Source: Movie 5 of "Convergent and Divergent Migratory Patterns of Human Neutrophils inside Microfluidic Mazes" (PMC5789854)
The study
The authors load human blood neutrophils into microfluidic mazes of orthogonal 10 × 10 µm channels and track how they move in gradients of chemoattractants (LTB4, fMLF, C5a, IL-8), alone or combined, with or without kinase inhibitors.

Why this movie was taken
It tests the combined gradient of LTB4 (10 nM) and C5a (10 nM) on neutrophils treated with LY294002, a PI-3 kinase inhibitor (50 µM in the paper). Time-lapse with a 10X objective, at 37 °C; grey transmitted-light-type image, no fluorescent marker described. One panel: one maze (350 × 550 µm) of square posts separated by channels, nodes 50 µm apart. The cell-loading channel appears to be at left and the chemoattractant reservoir at right (inferred from the design and the first frame; not labelled). The direct route between them is 650 µm. Printed clock 0 to 180 min, 91 frames, so about 2 min per frame. No scale bar.

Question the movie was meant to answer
With PI-3 kinase inhibited, do neutrophils enter the maze, how many, and what paths do they take?

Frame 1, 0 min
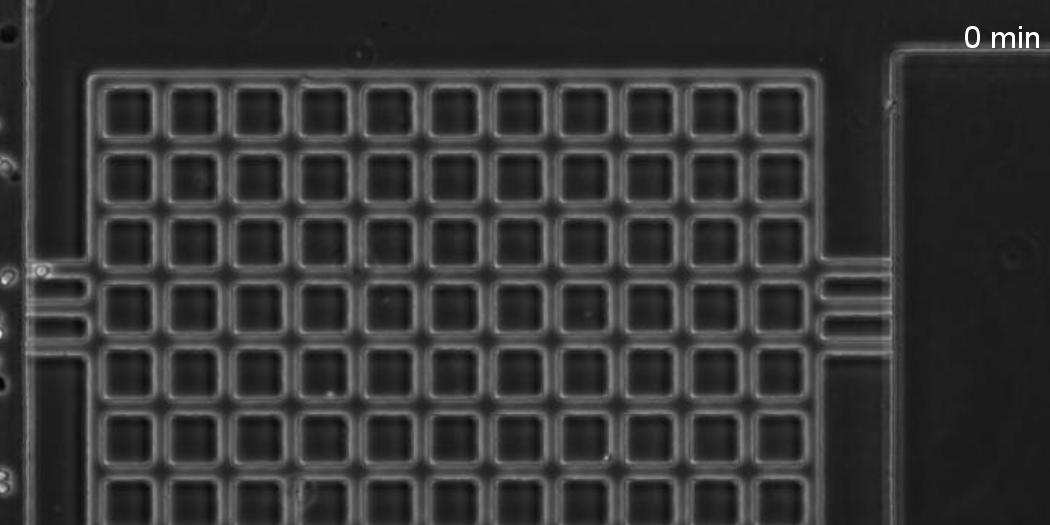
Human neutrophils sit in the loading channel, separated by a maze of cell-sized passages from a reservoir that should be supplying LTB4 and C5a. From other work, LTB4 acts through BLT1 and C5a through C5aR1. Both receptors couple mainly to Gi, whose βγ subunits activate PI3Kγ. The resulting PIP3 at the cell front helps recruit Rac activators and build branched actin there, while RhoA and myosin contract the rear. LY294002 blocks PIP3 production, though at 50 µM it also hits mTOR and other kinases. Parallel routes, notably p38 MAPK, can still support chemotaxis, and C5a is often classed as an "end-target" signal that relies more on p38, LTB4 as an "intermediary" one that relies more on PI3K. The experiment therefore asks whether the pair can still recruit neutrophils, and whether the cells choose direct routes, at every junction, without PI3K.

At 0 min recruitment has barely begun, if at all. A few rounded cells lie in the loading channel, and one small, round cell already occupies the mouth of the uppermost entry passage; one frame cannot tell whether it crawled there or was pushed in during loading. I see no clear neutrophil in the maze, the exit passages or the reservoir. The gradient itself is invisible, so only the cells' behaviour will report it.

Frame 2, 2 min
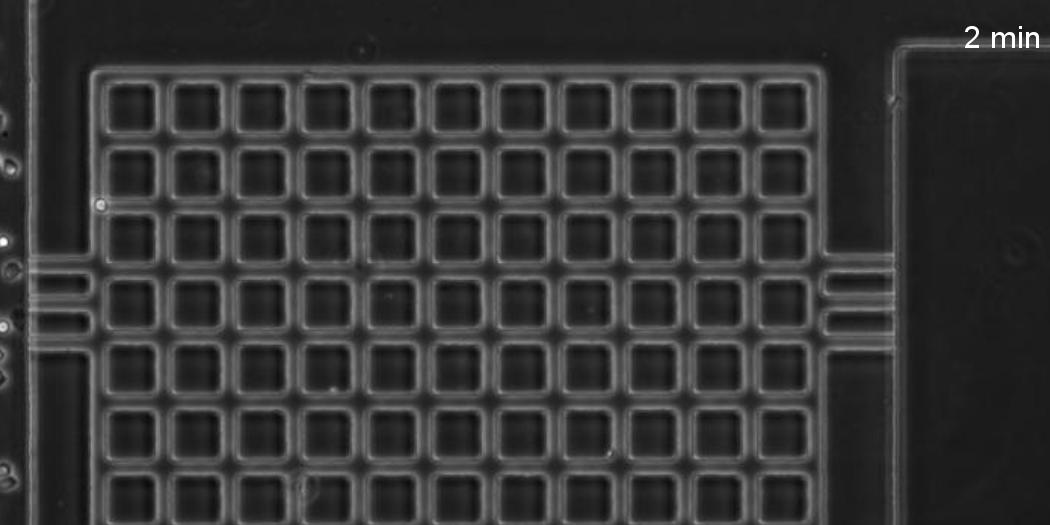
A cell has entered the maze, but this is weak evidence for chemotaxis under LY294002. The cell in the uppermost entry passage is gone, and a similar small, round cell now sits against the maze's near wall, one junction to the side. If it is the same cell, it covered roughly 90 µm in about 2 min, around 45 µm/min. In comparable confined channels, healthy neutrophils average about 18 µm/min toward fMLF and 24 µm/min toward LTB4 (PMC4260850), usually stretched out with a distinct front and rear. This one is round, with no visible leading edge, and has travelled sideways rather than toward the reservoir.

Residual flow from loading may have carried it, but a fast crawling burst between frames fits as well, and one step cannot separate them. Loading-channel cells have also been rearranged and remain mostly rounded, with none clearly polarised toward the entries. Sustained, self-driven turns at later junctions would be better evidence of guidance.

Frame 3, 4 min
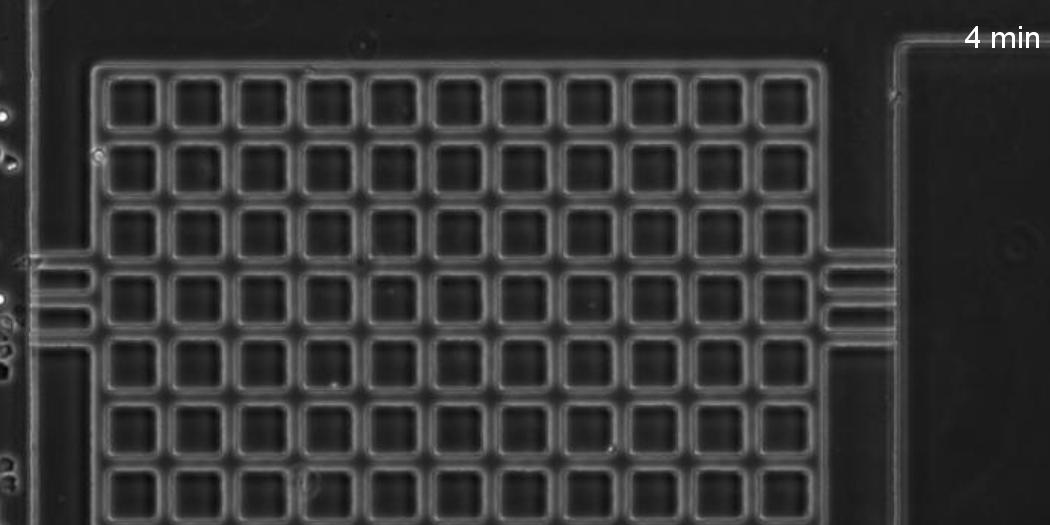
A second neutrophil is now probably starting to enter the maze under its own power, a better sign of surviving motility than the first cell gave. At the mouth of the uppermost entry passage lies a low-contrast, flattened cell with a tapered end still in the loading channel. It may be the ring-shaped cell that lay just outside at 2 min. Spreading into a passage suggests actin-driven protrusion and adhesion despite LY294002, perhaps through p38 or residual PI3K activity, though the frames cannot tell which.

The first cell is still moving along the near wall, away from the entries, and has passed most of one post. After allowing for a small image shift, that is about 33 µm, or 16 µm/min, within the usual crawling range. Crawling is now more plausible for this step, but the cell remains round and a fading residual flow could also explain the slowdown. It passed a junction without turning toward the reservoir, so directional guidance remains unproven.

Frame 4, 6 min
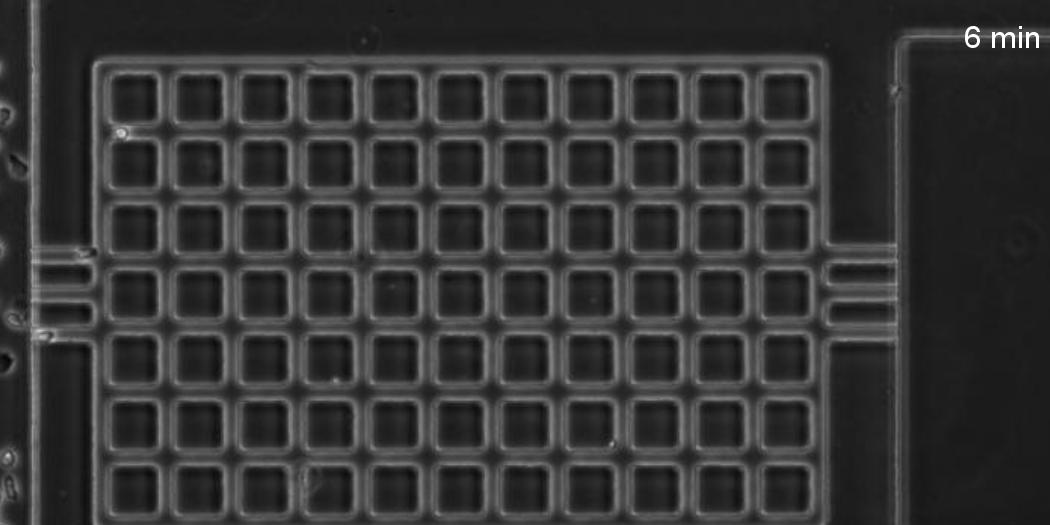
Neutrophil recruitment is now under way, and LY294002 has not abolished motility. The first cell finished its run along the near wall and turned at the next junction into a channel leading toward the reservoir. Its path of about 30 µm in 2 min (15 µm/min) matches the previous interval, so fading residual flow, which I raised earlier, now looks less likely than crawling. The turn fits gradient sensing, but one correct choice after a passed junction could be chance.

The second cell has probably crossed most of the uppermost entry passage, about 45 µm at 22 µm/min, elongated along it. A third has entered the mouth of the lowest passage. Several loading-channel cells look darker and irregular rather than bright and round, suggesting that they are spreading on the substrate. Actin protrusion and rear contraction evidently persist, probably through PI3K-independent Rac activation, p38 signalling or incomplete inhibition; the movie cannot separate these.

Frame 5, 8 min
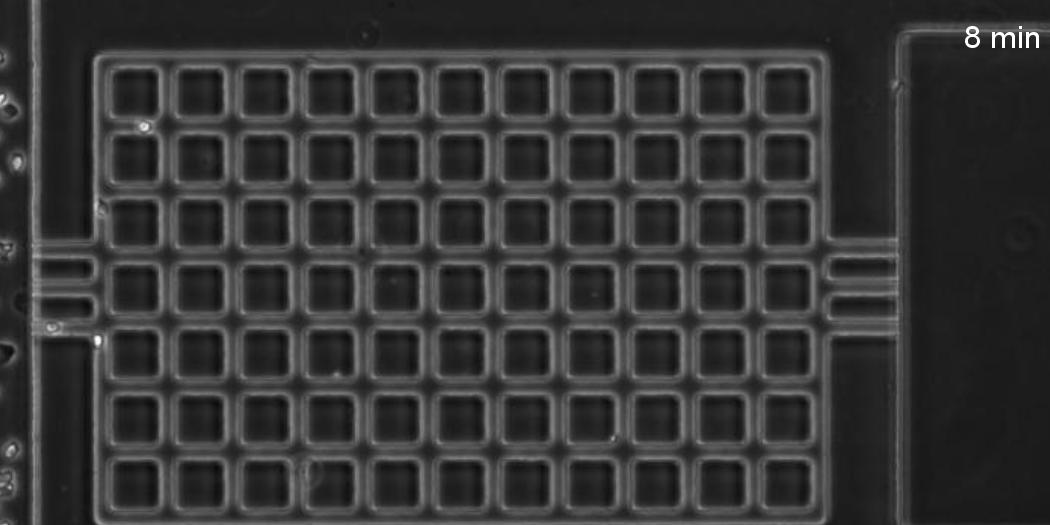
Recruitment continues despite LY294002, but early path choices show little bias toward the reservoir. The second neutrophil left the uppermost passage and turned sideways along the near wall, as the first had, covering about 35–40 µm (near 19 µm/min) as a low-contrast, flattened cell. The third has probably crossed the lowest passage (about 25 µm/min) and now lies just past it on the opposite side, while a probable fourth follows behind. These opposite turns argue against a single bulk flow carrying the cells. They fit persistent crawling along walls, with the chemoattractant perhaps promoting movement better than steering it, although an untreated comparison is needed to blame PI3K loss.

The first cell continues toward the reservoir but has slowed to about 9 µm/min and remains compact. In the loading channel, several cells look bright and round again, so the spreading I inferred at 6 min may have been transient or partly a focus effect.

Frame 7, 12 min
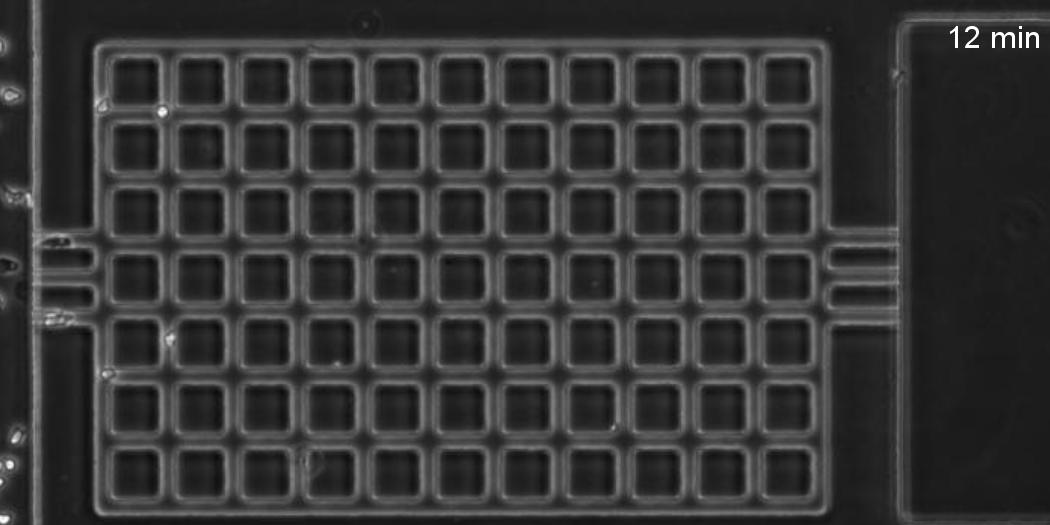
LY294002-treated neutrophils keep crawling at near-normal speed, and their steering now looks better than I suggested at 8 min. The third cell is fastest: it rounds a post's corner toward the reservoir, then at the next junction turns sideways back toward the maze's midline, covering about 55–60 µm per 2 min (nearly 30 µm/min, if I have linked it correctly). That lateral reversal is hard to explain by flow. The fourth follows its first leg and is just turning toward the reservoir.

The second cell crawls along the near wall at about 17 µm/min, passing one junction and reaching the one where the first cell turned, now wedge-shaped. Following could reflect shared geometry and gradient, or LTB4 released by leaders; the movie cannot tell.

The first cell reached its next junction and stalled there, round, for about 2 min, perhaps because its front has not stabilised. Elongated newcomers now fill parts of the uppermost and lowest passages, so recruitment continues.

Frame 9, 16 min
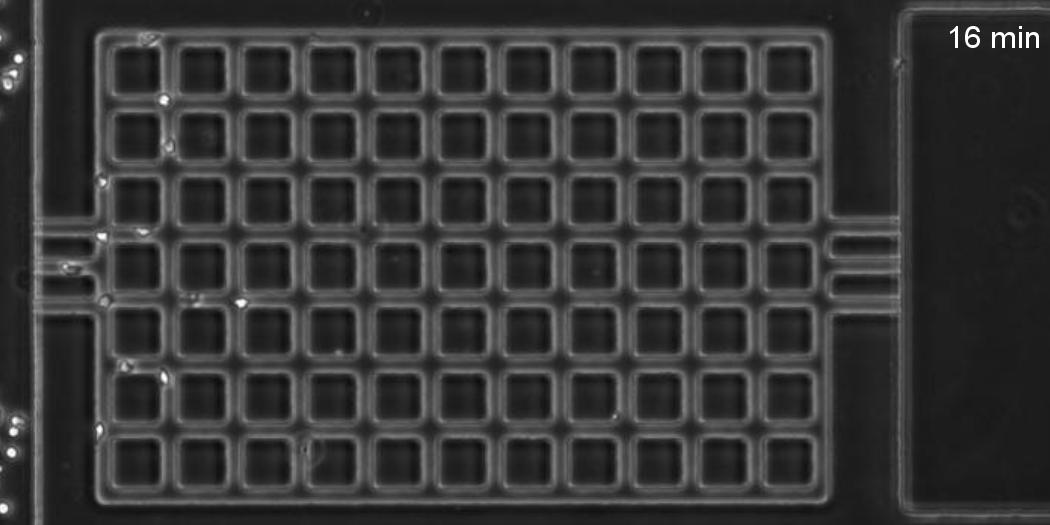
Recruitment has accelerated despite LY294002: neutrophils inside the maze rise from four to about twelve in 4 min. The elongated mass in the lowest passage was probably several cells in single file, since three newcomers soon appear just beyond it. The middle passage is now in use too. The shared burst could reflect a strengthening gradient or LTB4 relay; the movie cannot separate these.

The third cell has turned toward the reservoir and is now the furthest in, at the third column of junctions (last step about 25 µm/min). Another cell follows in the same channel at similar speed. The second cell rounded the maze corner and crawls toward the reservoir, but the fourth turned sideways away from the midline, and a newcomer kept to the near wall past a junction. Motility is therefore robust while route choice stays mixed.

The first cell remains round at its junction, a stall now near 6 min, so arrest is cell-specific. No cell has reached the exits.

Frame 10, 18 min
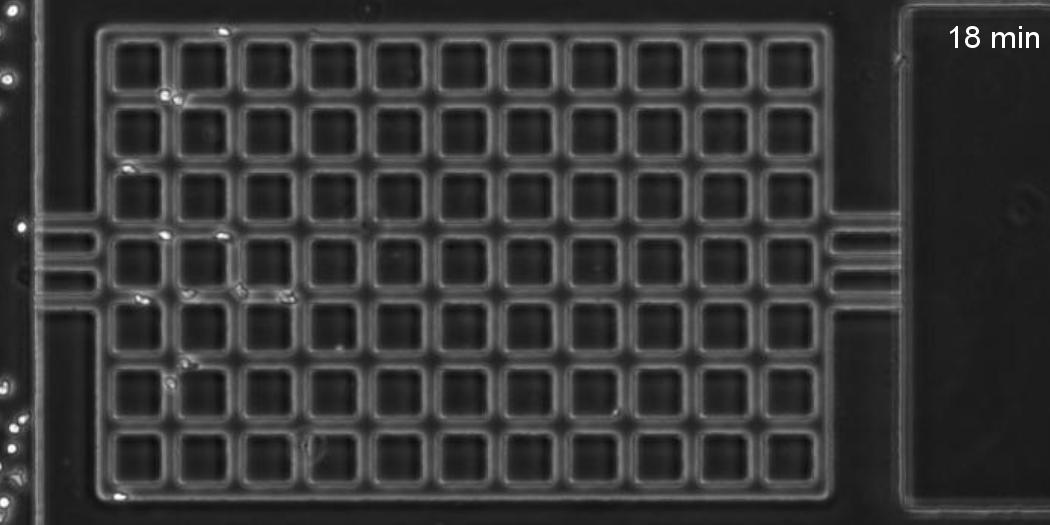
The LY294002-treated neutrophils now steer mostly toward the reservoir, suggesting that guidance, not just motility, survives inhibition. The 13 cells now visible match the earlier twelve plus the one then in the middle passage. With all entry passages empty, the burst has paused while its members advance.

Both near-wall cells that had wandered sideways have turned into reservoir-ward channels, one at the maze corner after about 65 µm. Two neighbours off the uppermost entry advance in tandem at about 24–30 µm/min, each going straight through a junction; the second cell runs along the outer channel at about 28 µm/min. The third leads at about 18 µm/min, nearing the fourth junction column, with three cells spaced behind it.

The first cell's junction now holds two cells, one beginning to leave toward the reservoir, perhaps the newcomer. The fourth has nearly stopped and rounded. A steepening gradient sensed through residual PI3K or parallel pathways could explain the alignment, but outer walls and persistent crawling also favour these routes.

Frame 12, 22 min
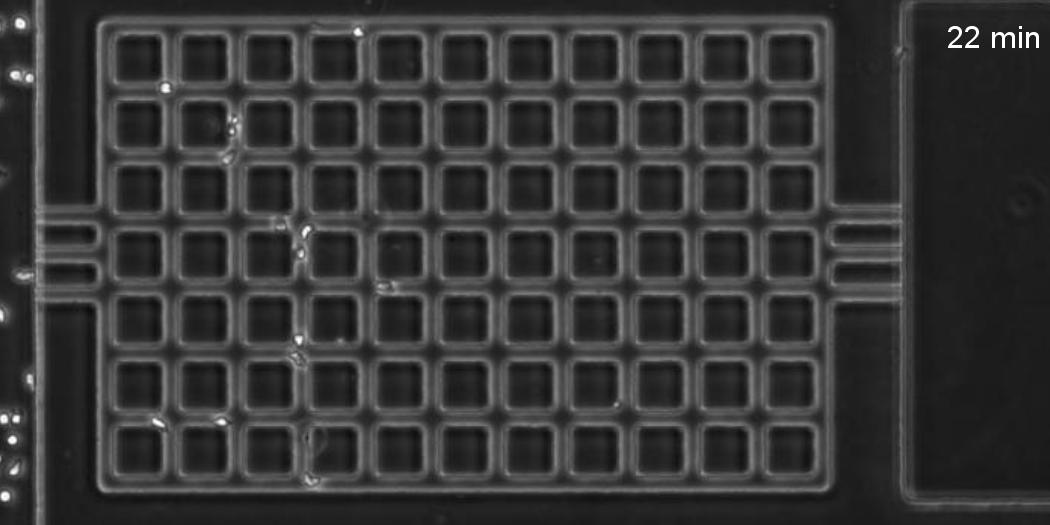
Directional bias is surviving LY294002: the 13 visible neutrophils have shifted toward the reservoir by roughly 65 µm on average in 4 min, and none has visibly gone back to the loading channel. The two in the outermost channels, steered by long walls, are among the fastest: the second cell at about 26 µm/min and the opposite-corner cell near 37 µm/min. The probable leader turned no corners and has passed the fifth column of junctions (about 19 µm/min).

Elsewhere, cells bunch near the fourth column, and several sit in sideways channels. The first cell's former neighbour turned toward the midline, with a follower reaching the same channel, while close crossings nearer the midline make individual links uncertain. Brief sideways legs could mean a less stable front without full PIP3 signalling, or normal exploration.

The fourth cell's rounding was evidently only a pause, as every cell near it has moved on. The first remains round and stalled after about 12 min. All entry passages stay empty, so this advance comes from the earlier burst.

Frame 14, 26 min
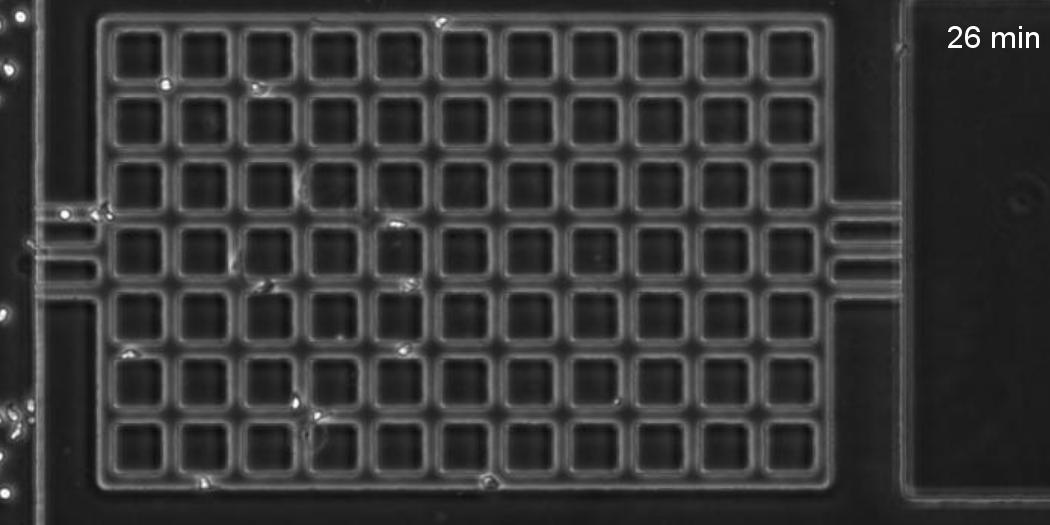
Recruitment has resumed under LY294002, but midline steering now looks less reliable than my 22 min note suggested. The former leader advanced about 50 µm toward the reservoir, then apparently reversed through the junction it had just crossed, retreating about 32 µm in 2 min. Two of the bunched cells near the midline also seem to turn back toward the entries, spread thin and low in contrast, though their individual links are uncertain.

Meanwhile the opposite-corner cell runs along its outer channel at 30–38 µm/min and is now furthest in, so bulk flow cannot explain both directions. Outer walls offer fewer choices; at open junctions, fronts may be less stable without full PIP3 signalling, or neighbours' LTB4 may distort the gradient. Normal exploration remains possible.

One newcomer passed the entries and has already turned reservoir-ward. About three cells crowd the uppermost passage and its exit, and another elongates into the middle one, suggesting a second wave. The first cell remains stalled, now for about 16 min.

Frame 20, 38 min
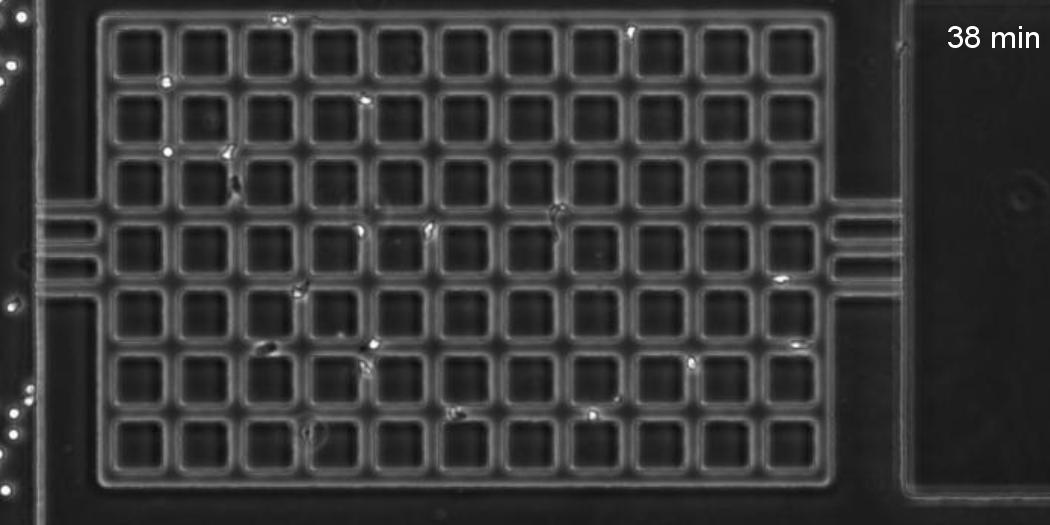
Some LY294002-treated neutrophils can hold a direct course across open junctions, so my doubt at 26 min about midline steering was too general. One near-midline cell crosses about six junctions without turning (roughly 280 µm at 23 µm/min) and now lies in the last column of posts, in line with an exit passage. A neighbour runs straight for about 220 µm, then turns sideways. The opposite-corner cell leaves its wall and probably turns inward to the last column too. No cell has entered an exit.

Other cells commit less. The second cell twice leaves the outer wall, returning once, yet gains about 145 µm. Another reaches that wall, crawls back toward the entries, then reverses. Fronts evidently can persist with PI3K inhibited, perhaps through p38 or residual PI3K activity; gradient sensing and simple persistence both fit.

The second wave has entered, leaving about 19 cells inside and empty entry passages. Its leading file dispersed at junctions, one round newcomer creeps at about 6 µm/min, and the first cell remains stalled.

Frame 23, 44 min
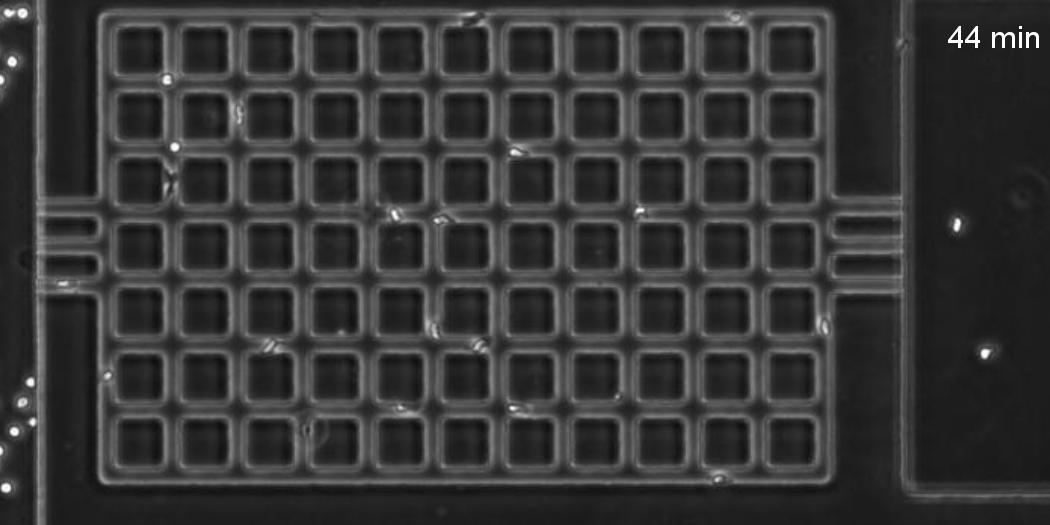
Neutrophils have now completed the route under LY294002: the two leaders in the last column of posts occupy the middle and lowest exit passages by 40 min and lie in the reservoir by 42 min. They probably reach those passages at about 43 µm/min, then leave them at about 30 µm/min, so contraction and protrusion remain well coordinated. In the open reservoir both become compact and separate (roughly 8 and 21 µm/min), probably because confinement and the gradient are lost there, though passive drift may contribute.

A third cell runs to the far wall and turns along it toward the exits, a choice that favours gradient sensing over persistence alone. Elsewhere steering stays mixed. One cell stretches sideways and then regains a reservoir-ward course, two advance by reaching outer channels, and a thin, spread cell crawls back toward the entries and stops beside a round one.

Entry continues as a trickle. One newcomer crosses the lowest passage but turns sideways along the near wall, and another follows. About 18 cells remain inside; the first is still stalled.

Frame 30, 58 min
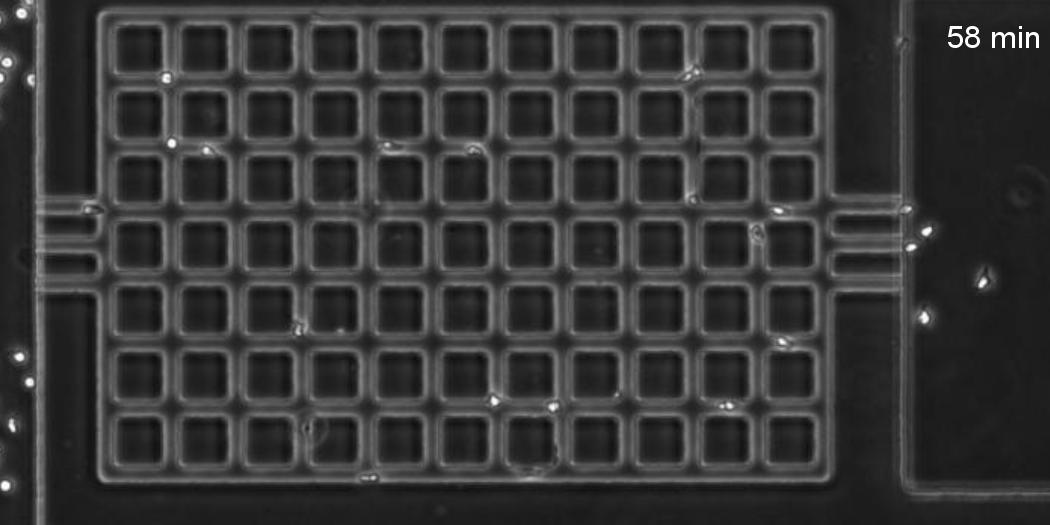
Exit into the reservoir is becoming routine under LY294002, and cells that reach the far wall mostly find it. The cell turning along that wall at 44 min crosses the lowest exit passage by 48 min. Both outer-wall runners then round their corners and crawl down the far wall to the exits, although one first backs away from its corner by about 40 µm between 46 and 48 min. One enters the reservoir by 56 min and the other reaches the uppermost passage's outlet by 58 min. Corners limit choice, but passing several side channels beyond them favours gradient sensing; the brief reversal shows that fronts can still flip even under wall guidance. Another cell lies at the middle passage's outlet.

An early arrival crawls back to the reservoir wall, changing shape as it goes, so active migration now looks likelier than the drift I suggested. By 56 min, three cells gather outside the lowest passage; LTB4 from newcomers could attract them, but loss of a gradient fits too.

Steering remains mixed, with one cell a row off the midline apparently backtracking. Another stretches into a thin strand about 70 µm long by 58 min, perhaps because its rear retracts poorly. Two round cells, including the first, stay arrested, while the spread cell beside one finally leaves reservoir-ward. Entry continues singly, leaving about 16 inside.

